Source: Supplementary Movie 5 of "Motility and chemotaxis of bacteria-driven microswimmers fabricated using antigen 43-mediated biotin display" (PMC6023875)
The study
The authors engineer Escherichia coli to display biotin on its surface through the outer-membrane protein antigen 43, so that cells bind streptavidin-coated microparticles. They then study how these cell-particle complexes ("bacteriabots") move in liquid and in chemical gradients.

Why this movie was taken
It is one of a set of examples with different numbers and arrangements of attached cells. Here, according to the caption, three wild-type (flagellated, MG1655-derived) E. coli are attached to one particle, with their long axes not aligned. Cells express EGFP (green); the streptavidin-coated PMMA particle, 2.2 µm in diameter, is red fluorescent. Yellow is where green and red signals overlap. Single panel, dual-colour widefield fluorescence with a 40x objective, 10 frames per second; the printed clock runs from 0.0 to 5.4 s. Scale bar 4 µm. Individual cells may be hard to separate in the image.

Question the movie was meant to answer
How does a particle carrying three non-aligned bacteria move, if at all, in position and orientation over a few seconds?

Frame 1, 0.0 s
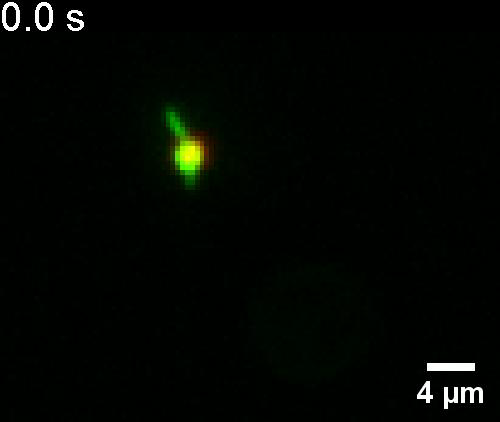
Three E. coli are joined to one 2.2 µm particle as a single rigid body, held by biotin that antigen 43 displays on their outer membranes and that binds the particle's streptavidin. Each cell normally swims by rotating several flagella with proton-driven motors: counterclockwise rotation bundles the filaments and pushes the cell forward, while clockwise switching breaks up the bundle and reorients it. At this scale viscosity dominates and coasting is negligible, so the complex should move according to the sum of its cells' thrusts and torques at each instant. Thrusts pointing different ways can partly cancel, and off-centre ones should turn the particle. The movie tests whether this non-aligned arrangement produces travel, rotation or neither.

At the start, one cell stands out from the particle, its EGFP-filled body visible as a rod for nearly 3 µm, so it is probably attached near one pole. A shorter EGFP projection on roughly the opposite side suggests a second cell, tilted or lying partly across the particle. The strong EGFP overlapping the particle fits cell bodies above or below it, probably including the third, which I cannot separate. The axes already look non-aligned, but flagella are unlabelled and one frame cannot show whether the motors are driving motion.

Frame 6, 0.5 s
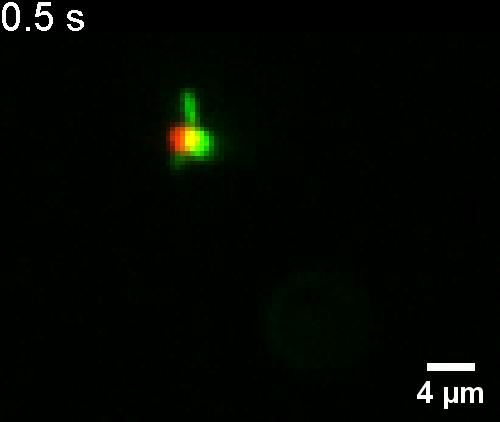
The complex turns quickly and travels slowly, as expected if three unequal, off-centre thrusts leave a net torque and a small net force. The strongly fluorescent cell that overlaid the particle swings to its side within 0.1 s, is clearest as a separate short rod at 0.2 s, then partly overlaps the particle again by 0.3 s. This is the third cell I could not separate before; the fainter, shorter one still projects opposite the long cell. The long cell stays attached and swings about 20–30° in the image plane, so the whole body is probably rolling as well as yawing.

The particle also shifts by about 1.3 µm, roughly toward the long cell's free end. Its largest single step, about 0.8 µm, comes in the first 0.1 s with the roll, so some of it may be the swing of an off-centre body. The long cell may also be pulling, or the other two pushing; unlabelled flagella leave this open. The fast roll exceeds what Brownian rotation should give a 2.2 µm sphere in 0.1 s, so the motors are probably active, although diffusion contributes.

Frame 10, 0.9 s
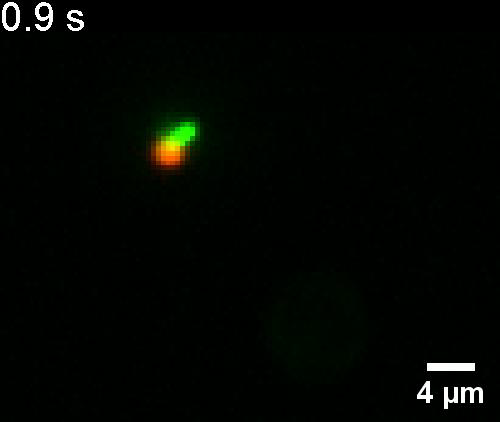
The complex keeps rolling, and its travel turns by about 100°, probably because the cells' thrusts are fixed relative to the particle and are carried round with it. The long cell swings about 35–40° in 0.1 s. It then blurs to a faint haze by 0.8 s and is lost by 0.9 s, as expected if the roll tips it out of focus. The brightest cell, compact when seen nearly end-on, crosses the particle's edge and emerges as an outward-pointing rod. The short projection also disappears, and EGFP signal over the particle suggests that at least one cell now lies above or below it. Detachment cannot be excluded, but multiple biotin–streptavidin bonds make it less likely.

The particle moves about 1.7 µm, mostly after 0.7 s. It heads away from the side where the bright cell emerges, which would fit that cell pushing from behind. That burst, 7–10 µm/s, exceeds the few tenths of a micrometre per frame expected from diffusion, strengthening the case for active motors. A clockwise motor switch could also have redirected it, but body rotation alone is enough.

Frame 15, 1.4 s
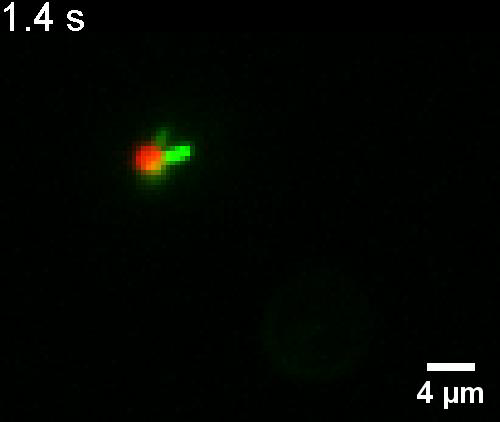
The complex settles into a steadier swim with one cell trailing, while the body still wobbles. The particle moves about 1.7 µm, roughly away from the bright cell's free end and mostly in the first 0.2 s. That is what one dominant cell pushing from behind would produce, though the other cells may contribute. The bright cell stays on the same flank and swings back and forth, ending about 30° from where it started.

Around it, the other cells move in and out of focus. A haze appears beside the particle by 1.1 s and resolves by 1.4 s into a dim rod about 50° from the bright cell, while diffuse EGFP shows at the particle's lower edge. All three cells therefore probably remain attached, making the detachment I left open less likely. Probably the body rolls roughly around the bright cell's axis, as counter-rotation against spinning flagella would cause, but 10 frames per second may undersample this.

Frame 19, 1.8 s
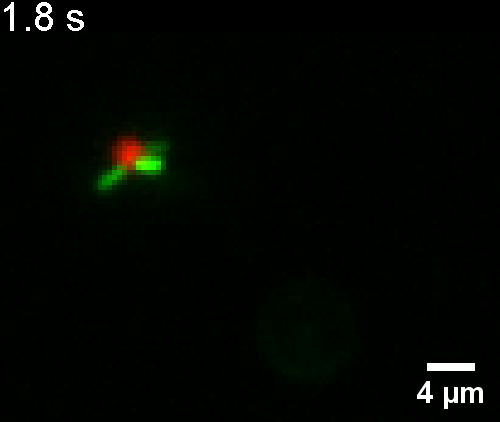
All three cells are now distinguishable, and the complex turns steadily while it swims. The diffuse EGFP below the particle sharpens into a rod nearly 3 µm long, probably the original long cell rolling back into focus, so the losses I noted earlier were cells tilting out of view, not detachment. All three swing in the same rotational sense: the bright cell by about 15–20°, the dim cell and the long cell by more. These unequal projected angles suggest that yaw is combined with roll, because the cells are held on one rigid body. The dim cell then blurs beside the shortened bright cell.

The particle moves about 1.6 µm, still roughly away from the bright cell, with the largest step in the last 0.1 s. At about 4 µm/s, it is well below the 20–30 µm/s typical of free E. coli. Besides the particle's drag, the long cell, now angled forward, probably opposes the rear cells if it pushes inward. A faint out-of-focus object also drifts slightly, so flow may contribute.

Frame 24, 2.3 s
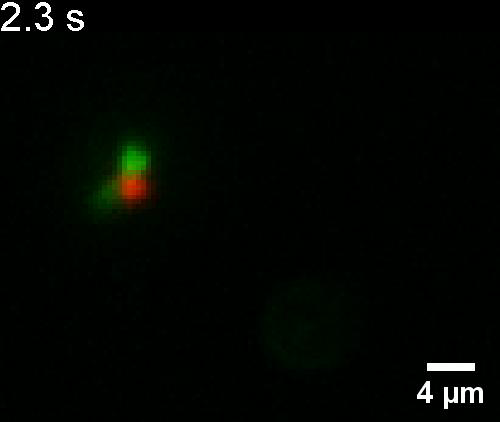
The complex rolls sharply and its travel turns by about a right angle, which supports thrust fixed to the body. Within 0.2 s the bright cell crosses over the particle and emerges at least 90° round from its former side, while the long cell and the short dim cell, on roughly opposite sides, change direction much less. The roll axis therefore lies closer to the long cell than to the bright cell's axis, which I proposed earlier.

The particle moves about 2.7 µm away from the bright cell's new side, some 1.8 µm of it during the roll, although wobble of an asymmetric body may account for part of that. The particle itself dims and blurs at 2.0–2.2 s while the bright cell is still sharp. Rotation about its own centre could not do that, so the complex is also shifting along the optical axis, and in-plane travel understates its real path. The bright cell probably still pushes from behind. The faint background object barely drifts, and not in the same direction, so flow is an unlikely cause. By 2.3 s the bright cell broadens, the long cell is hazy and the dim cell disappears, probably through tilt, this axial shift or overlap.

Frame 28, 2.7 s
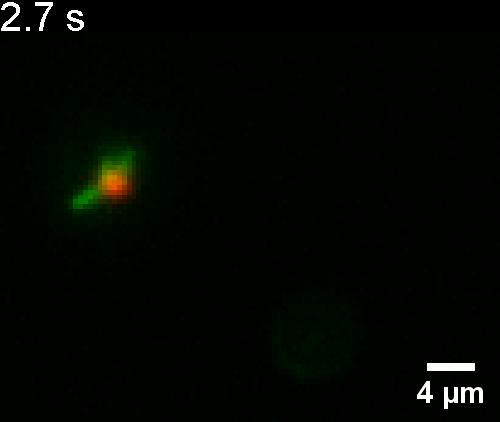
The complex keeps rolling, and its net travel swings sideways, roughly toward the long cell's side. In the first 0.1 s the bright cell and the hazy long cell turn about 20–30° in opposite senses. Pure in-plane yaw cannot do that on one rigid body, so the body must be tilting out of plane, although the long cell is then so faint that its angle is rough. The long cell then sharpens into a clear rod and swings back about 15°, while the bright cell dims and EGFP over the particle increases. Probably the bright cell is tilting above or below the particle; the narrow projection at its rim may be its edge or the dim cell.

The particle moves, partly retraces its path, then advances again, netting about 1.5 µm, or about 4 µm/s. During the backtrack its own signal dims again, so the complex is moving along the optical axis too, and the apparent reversal may be one view of a three-dimensional wobble. As the bright cell's in-plane thrust shrinks, the other cells may steer more, with the long cell now leading. A motor switch could do the same. The out-of-focus object drifts almost oppositely, so uniform flow does not explain the travel.

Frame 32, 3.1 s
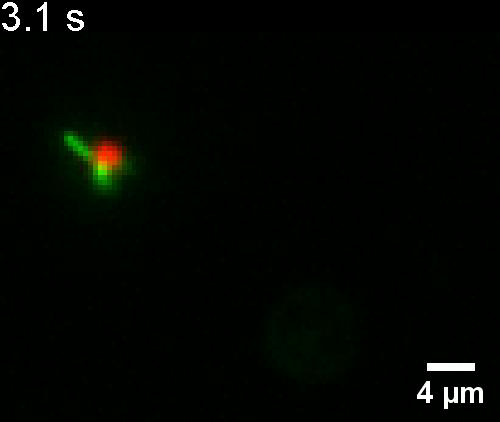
The complex rolls sharply again, moves away from the bright cell, then almost stops, so its thrusts can nearly cancel. Within 0.2 s the bright cell crosses the particle and emerges as a rod on the far side, leaving the particle mostly clear of its EGFP. The dim third cell reappears as a faint stub roughly opposite the long cell, so all three probably remain attached. This second crossover, with the long cell changing direction far less, again suggests a roll axis nearer the long cell.

The particle moves about 2 µm in the first 0.2 s, about 1.7 µm of it in the first 0.1 s alone, although the roll of an off-centre body may supply some of that. Another step of about 0.6 µm follows, then almost nothing in the last 0.1 s. The long cell keeps swinging one way, about 70° in all, well beyond Brownian rotation. Until the stall the heading turns in the same sense, as body-fixed thrust would make it. The 10–15° turn during the stall itself is little more than Brownian rotation, so it does not show that a torque remains.

The bright cell still trails during the stall, so its position alone does not set speed. Opposing thrust from the long cell, now angled forward, or a motor switch could explain it.

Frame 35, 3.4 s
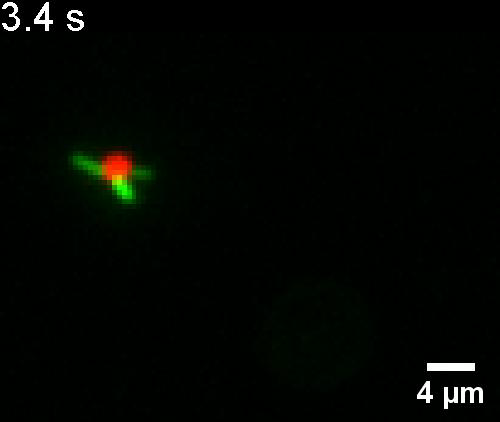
The complex rolls less, and all three cells come close to the focal plane together. The dim cell grows from a faint stub into a clear rod roughly opposite the long one, and the bright cell points out between them, so all three are clearly still attached along different axes. The body first yaws slightly, then in the last 0.1 s turns the other way, and all three cells swing about 30–40° in the same sense. That is mostly in-plane yaw, and several times the rotation Brownian motion would typically produce in that time.

The particle shifts toward the bright cell, backs away by about 1 µm, then returns. Its net travel is about 1.3 µm, toward the side bearing the bright and dim cells. My view of the bright cell as a rear pusher therefore fails here; probably the long cell, now trailing, contributes more, or a motor switched. Some of the shift may be rocking, because the dim cell's free end moves least during the last turn.

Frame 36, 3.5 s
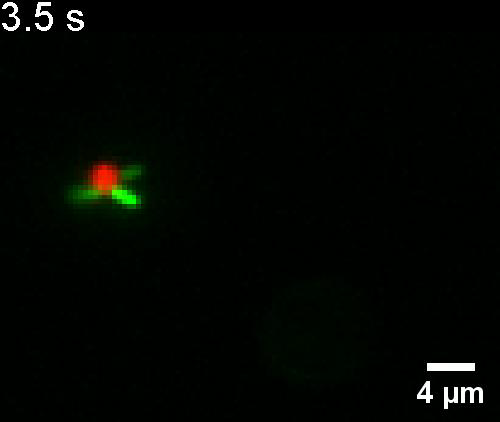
The complex pivots almost as a flat, rigid body, so off-centre thrust is now producing mainly torque rather than directed travel. In 0.1 s the bright and dim cells swing the same way by about 25–30°, keeping their mutual angle, and the long cell turns the same way by rather more as it blurs. That is mostly in-plane yaw, about three times what Brownian rotation typically gives a bare 2.2 µm sphere in that time. A small tilt accompanies it: the long cell dims and shortens, and the bright cell overlaps the particle less.

The particle moves about 1.3 µm and the long cell's free end about 3 µm, while the bright cell's free end shifts less than 1 µm. Much of the particle's displacement is therefore a swing about a point near the bright cell's outer end. The movement also points away from the dim cell and partly toward the long cell, which weakens my suggestion that the long cell was pushing from behind. Unlabelled flagella leave open which cell supplies the torque, and whether a motor switched.

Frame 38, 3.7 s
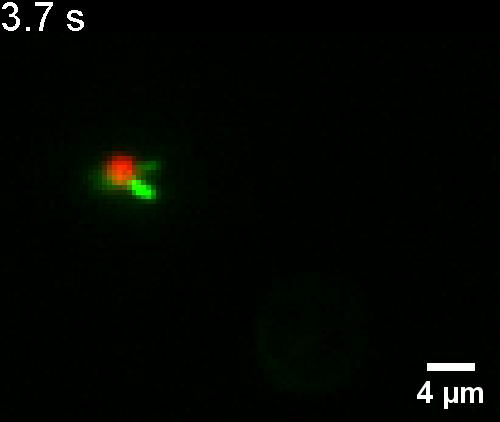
The complex almost stalls, then surges about 1.8 µm in 0.1 s, so the balance of its cells' thrusts has probably shifted. In the stall the particle moves only about 0.3 µm and the body yaws about 10°, then turns back by a similar amount, little more than Brownian rotation could give. During the surge the particle and the free ends of the bright and dim cells travel 1.2–1.8 µm in much the same direction, so this is mainly translation, unlike the preceding pivot. It far exceeds diffusion, and the out-of-focus object barely moves, arguing against uniform flow.

Meanwhile the long cell shortens to a haze and EGFP over the particle increases, probably because that cell is tilting above or below it. The travel is toward the dim cell's side and away from the long cell, which again allows the long cell to push from behind. Because the in-plane orientation changes so little, a motor switch or out-of-plane tilt explains the surge better than yaw alone.

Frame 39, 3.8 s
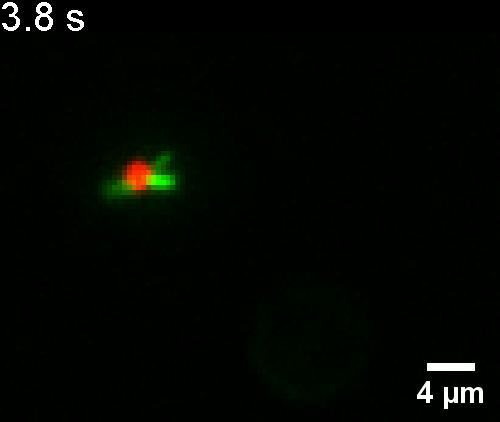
The surge carries on while the body starts turning again, so the cells now give both net thrust and net torque. The particle travels about another 1.5 µm, again toward the side bearing the bright and dim cells, so the two steps add up to about 3 µm. Its heading, however, bends by about 45° in the opposite sense to the body's turn. Thrust fixed to the body should have been carried round with the body, so the thrust balance itself has probably changed between these two frames, although the swing of an off-centre body could supply part of the bend. The long cell may still push from behind, but less directly: the particle no longer moves straight away from it. Unlabelled flagella leave open whether the other two pull or swim weakly.

The bright and dim cells swing about 30° in the same sense and roughly keep their mutual angle, around three times the typical Brownian turn for a bare 2.2 µm sphere in 0.1 s. The long cell hardly changes direction but extends from a haze into a recognisable rod. On one rigid body, that probably means yaw plus a tilt bringing the long cell back toward the focal plane, supporting the tilt I inferred from its haze.

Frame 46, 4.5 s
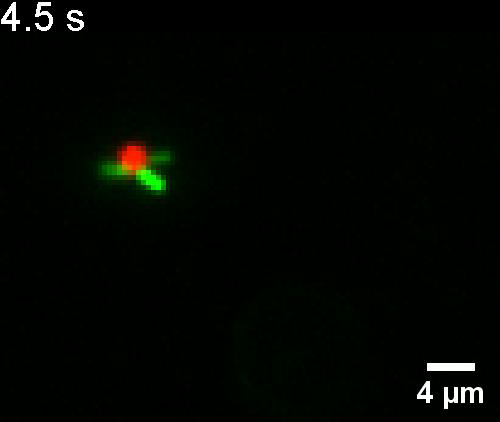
The forward surge ends, and the complex goes back to rocking and pivoting, so a favourable thrust balance lasts only a few tenths of a second. By 4.0 s the long cell has shortened to a haze while EGFP over the particle rises, probably because it tilts towards end-on. The particle meanwhile backs off about 1.2 µm, away from the bright cell. With the long cell's in-plane push reduced, the bright cell may push from behind again, though slight drift, also seen in the out-of-focus object, may contribute.

The long cell returns as a rod by 4.3 s as the body yaws about 20° and the particle jumps 1.3 µm. The turn then reverses: all three cells swing about 45° the other way in 0.2 s, roughly three times typical Brownian rotation. The particle moves about 2 µm and the long cell's free end over 4 µm, but the other two free ends only about 1 µm. That is a pivot near those ends, as at 3.5 s but in the opposite sense, and it ends in nearly the same pose, the same face toward the viewer. Constant body-fixed thrusts should give one constant turn in the body's own frame, so the thrusts probably changed, through motor switching or rebundling, unless a cell briefly touched a surface. In other bacteria-driven beads, near-constant force and torque trace helices, interrupted presumably by flagellar changes (PMC5604384).

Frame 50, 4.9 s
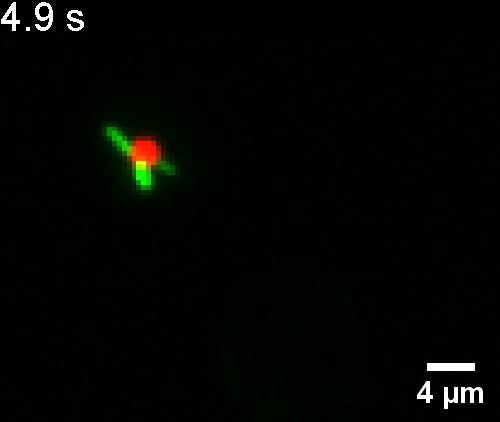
The complex drifts slowly, then begins another accelerating turn, so the pivoting recurs within a few tenths of a second. Over the first 0.2 s the particle moves about 1 µm toward the bright and dim cells with little turning. The long cell, sharpening from a haze into a rod, then trails and could again be pushing. The out-of-focus object has become too faint to judge whether flow adds to this slow drift.

All three cells then swing the same way, slowly at first and by about 20° in the last 0.1 s, about twice typical Brownian rotation. This continues the sense of the turn before 4.5 s. At 4.8 s the body shows nearly the same pose as at 3.4 s, yet it goes on to turn the opposite way, which again suggests that the torque changes with time rather than being set by the arrangement alone. The bright cell overlaps the particle more, so some tilt probably accompanies the yaw.

In that last step the long cell's free end moves over 2 µm and the bright cell's about 1.5 µm, but the dim cell's only about 0.6 µm. Surface contact by the bright cell is therefore less likely here; off-centre thrust remains sufficient, although brief dim-cell contact cannot be excluded.

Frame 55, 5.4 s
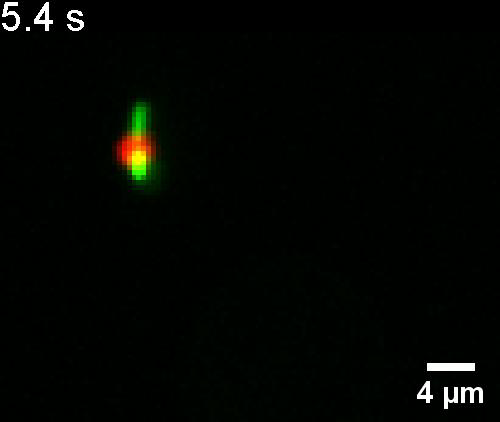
The complex turns while its particle travels round a small loop, so its thrust is not absent but keeps being redirected. The particle ends about 0.8 µm from where it was after 0.5 s, although most of its steps are 0.55–0.65 µm in 0.1 s, above the diffusive range. The long cell swings about 20° by 5.0 s, partly swings back by 5.2 s, then turns roughly 30–35° in 0.1 s. That is three to four times typical Brownian rotation for a bare sphere, so probably motor-driven, whereas the earlier swing back is nearer the diffusive range.

In the fast turn the dim cell swings the same way and blurs into haze. The bright cell changes direction less but moves farther over the particle, whose edge softens, so yaw is combined with roll and probably a small shift along the optical axis.

Over the movie, three non-aligned cells stay attached and produce short bursts of travel, repeatedly redirected or stalled. Body rotation accounts for some of this, but opposite turns from nearly the same pose suggest that the thrusts themselves also change. Unlabelled flagella leave each cell's share and the cause of those changes unresolved.

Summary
Biotin on antigen 43 holds three E. coli to one streptavidin-coated particle, so each cell's flagellar thrust is probably carried round as the body turns. Because viscosity dominates, travel follows the balance of thrusts at each instant, and off-centre thrust adds torque. The complex first moved erratically while rolling (0–0.9 s), then swam more steadily, with the bright cell trailing (about 1.0–1.8 s). Sharp rolls by 2.3 and 3.1 s carried the bright cell across the particle, the first turning the travel and shifting the complex along the optical axis, the second ending in a near-stall. From 3.4 s it alternated between pivots (3.5 s, then the opposite way before 4.5 s and to 4.9 s), a two-frame surge of about 3 µm (3.7–3.8 s) and a small loop with turning (to 5.4 s). Cells that vanished came back into focus, so all three probably stayed attached. No single cell explains the travel: the rear-pusher reading of the bright cell failed at 3.4 s, and the long-cell version fits only the surge, and its second step poorly. Opposite turns from nearly the same pose suggest that the thrusts also changed with time.

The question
The complex moves, but does not hold a course. The particle lies about 5 µm from its start at 1.8 s, about 7 µm at 3.1 s, then comes back to about 4.5 µm by 5.4 s. Net travel is below 1 µm/s, although the particle covers about 36 µm of in-plane path, typically 6 µm/s, and single steps reach 1.5–1.8 µm in 0.1 s, well beyond diffusion. Orientation changes constantly through yaw and roll: the long cell points quite differently at 0.0, 1.8, 3.1, 3.8 and 5.4 s, without steady spinning in one sense. The companion examples travel farther: about 66 µm net in 6.5 s with one cell, about 45 µm in 7.4 s with two aligned cells and about 20 µm in 13 s with two non-aligned cells. That ordering fits opposed thrusts wasting propulsion, but each is a single example and cell number also differs. The movie shows clearly how this complex moves, but only partly why, because flagella are unlabelled, sampling is 10 frames per second and the view is two-dimensional.

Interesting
1. All three cells stand out end-on when in focus (3.3–4.9 s). This could mean antigen 43–biotin is concentrated at the poles, or that swimming cells simply hit the particle end-first. E. coli bound to particles of the same size through biotinylated antibody attached by both poles and sides (PMC5473323), so three end-on cells could also be chance. I am fairly confident of the geometry, not of the cause. Fluorescent streptavidin on free cells, and attachment by non-motile cells, would separate these.

2. The same projected pose turns one way at 3.4–3.5 s and the other way at 4.8–4.9 s, by about 30° and 20° in 0.1 s, and in the surge the heading bends against the body's turn. Constant body-fixed thrust should not do this. In other bacteria-driven beads, near-constant force and torque give helices, broken presumably by flagellar changes (PMC5604384). Motor switching or rebundling is the likeliest cause here; brief surface contact remains possible, because some free ends stay nearly still in the pivots. Confidence is moderate that thrust varies, low on why. Fast three-dimensional imaging with labelled flagella, a smooth-swimming ΔcheY strain, and recording far from surfaces would test it.

3. One cell stays brighter than its partners, even when all are near focus (3.4, 3.8 s). EGFP expression may vary between cells, though tilt along the optical axis also concentrates signal; confidence is moderate. Measuring EGFP, biotin and swimming speed in single free cells would show whether brightness predicts attachment or thrust.

